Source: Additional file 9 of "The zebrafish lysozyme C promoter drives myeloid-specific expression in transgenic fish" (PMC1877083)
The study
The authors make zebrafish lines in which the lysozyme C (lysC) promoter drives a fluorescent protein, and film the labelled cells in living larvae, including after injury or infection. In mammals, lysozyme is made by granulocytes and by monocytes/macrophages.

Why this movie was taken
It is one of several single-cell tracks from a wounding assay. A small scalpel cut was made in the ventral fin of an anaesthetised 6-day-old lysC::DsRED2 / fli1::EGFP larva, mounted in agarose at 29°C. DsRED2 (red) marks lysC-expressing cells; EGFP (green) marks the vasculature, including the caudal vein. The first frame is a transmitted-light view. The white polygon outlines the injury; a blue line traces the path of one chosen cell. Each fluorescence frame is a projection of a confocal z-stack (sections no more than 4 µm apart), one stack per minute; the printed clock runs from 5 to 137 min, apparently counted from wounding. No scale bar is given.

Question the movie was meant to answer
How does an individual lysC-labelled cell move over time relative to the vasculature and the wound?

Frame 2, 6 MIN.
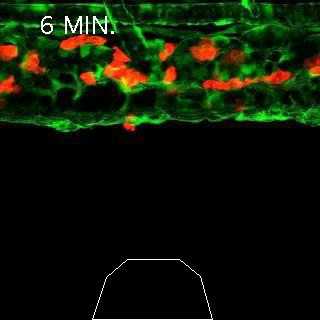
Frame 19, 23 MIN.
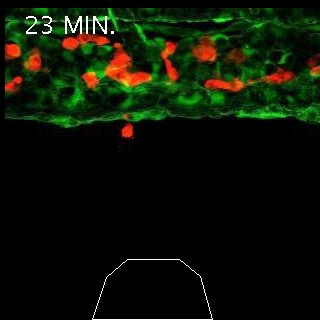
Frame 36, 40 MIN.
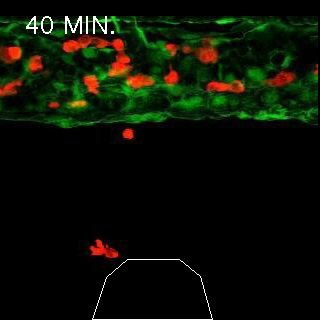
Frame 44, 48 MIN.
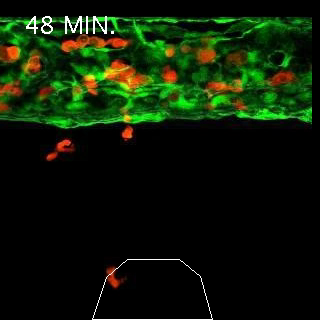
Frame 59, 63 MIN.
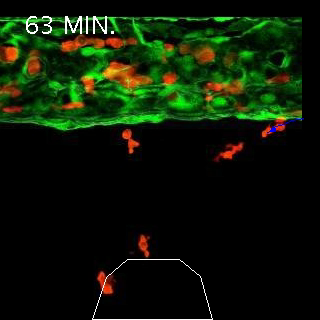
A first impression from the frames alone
One short stretch of the vascular border is used repeatedly as a holding, exit and return site. Seen: the first margin cell sits at the foot of an EGFP strut that runs between two dark spaces up to the DsRED2 cluster. A second cell straddles almost the same place from 75 min to about 118. A returning line of cells meets the border there at 129, and a flat DsRED2 cell lies along the same bright segment late on. Long stretches of border nearby see little traffic. Inference: the site could be a portal, such as a matrix gap, a vessel branch or a permissive endothelial or stromal cell, rather than cells crossing anywhere.

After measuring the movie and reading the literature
Wound-bound immune cells reuse one border stretch
In one injured zebrafish larva, 4 of 12 counted places where labelled immune cells met or crossed the lower edge of the tail's vessel region fell in one short stretch, but other stretches were used too and this clustering is no stronger than chance could give.

The test that the claim needs came out against it or could not be run. Of 12 border events that I counted in this one larva, 4 lie in the named stretch and 8 elsewhere. No any-window clustering test fell below P=0.05 (0.08-0.58; 0.19-0.98 when crossings are assumed to follow where cells are in the fin). More larvae, 3D depth and a matrix label are not available.

After a small cut in the ventral fin, lysC-labelled cells leave the tail's vascular and blood-forming tissue, visit the wound and often come back. I registered the frames (shifts of 4 px or less), mapped red signal along the border over time and read events from enlarged frames.

Repeated use of the stretch is seen. A first cell is out at x~128 by 7-8 min and parks until about 64 min. A second reaches the border at x~138 at 74-75 min and bulges outward intermittently until about 120 min. The cell tracked in Additional file 8 enters at x~75-90 and comes out at x~132 at 107 min. Two cells in line reach x~136 at 128-129 min and one goes in; a cell that emerges at 135-136 min may be the same one, so I do not count it again.

Its special status is not established. Cells also cross or park at x~25, 82, 97, 157, 195, 235-247 and the right edge. Red signal in the mid and whole fin is itself densest at x~134-140, so much of the clustering could be geometry. In favour, against the distribution of cells near the border the named window gives P=0.013-0.043, but it was named after looking; after the first cell leaves, the stretch holds 15% of border signal against an even share of 8%. Border brightness does not predict crossings. No cell is seen travelling down the strut, whose depth is lost in projection. A brightness reset between frames 43 and 44 prevents comparison of structures across it.

Files 7 and 8 are the same recording. The paper describes exit, return and second exit; Figs 5C and 6 show the parked cell and tracks touching this border, but sites are not compared.

Reused hotspots with waiting at the wall are known in mouse venules, second-wave reuse in culture, and matrix portals in zebrafish skin. Early accumulation in zebrafish is said to be mainly interstitial, so the edge crossed may not be endothelium. Many crossing points plus geometry and chance is my best account (about 0.65); a local portal remains possible (about 0.2). Cause and mechanism are untested.

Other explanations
(a) True local portal (matrix gap, junction, permissive cell), about 0.2. For: exit, emergence, re-exit and return by 4 cells within about 10 px over two hours. Against: 4 of 12 events, scans not significant, one larva, no matrix label. Portals are known elsewhere.
(b) Follow-the-leader or conditioning by an earlier cell, about 0.1. For: red spot recurs above cell 1; two cells arrive in line at 128-129 min. Against: nothing is outside the site for about 10 min between cells 1 and 2. Known in culture.
(c) The strut is a conduit from the central cluster, below 0.05. No cell is seen moving down it; it looks like a pillar between two dark lumens; depth is lost. The later events at 132-138 px are beside its foot.
(d) Drift or display artefact makes the events, below 0.05: shifts small; the frame 43/44 reset affects brightness, not the event positions.

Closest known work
Nearest: PMC6456621 (opened), mouse cremaster venules: a hotspot is a site used by at least three successive neutrophils, one or two per 100 µm, with neutrophils often staying more than 20 min between endothelium and basement membrane. Same: sequential use of one site and waiting at the wall. Differs: mouse, outward crossing in the passages read, many vessels. Left as possibly new: use in both directions at the larval caudal margin, in one larva and unproven.
PMC6581915 (opened): zebrafish neutrophils and macrophages use existing collagen/basement-membrane holes as portals; same organism, but epidermal basement membrane.
PMC10407253 (opened): second-wave neutrophils cross cultured endothelium near the first wave.
PMC8453019 (opened): zebrafish neutrophil accumulation up to 3-4 h is mainly interstitial, so the edge crossed here may be haematopoietic tissue rather than endothelium.
PMC7604347 (opened): zebrafish egress, crawling on outer vessel surfaces and reverse migration; no shared crossing site in the passages read.
Search results only, not opened: PMC8437435, PMC9827561, PMC4504024.

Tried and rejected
Replication in Additional files 7 and 8: same recording. File 4: no crossing in sampled frames. Bright EGFP as marker of crossing sites: no correlation. Strut as conduit: no cell seen in transit. Clustering: not significant by any-window scans. The automatic border fit failed at x 100-210 and was interpolated, so positions there were read from enlarged frames. Run counts per 12-px bin peak at x~132 but are inflated by flicker of one cell. Blue-dot tracking is reliable for file 8, noisy for files 7 and 9. The event list was made by one reader by eye, and right-edge exits are undercounted in the strict list (several counted as one).

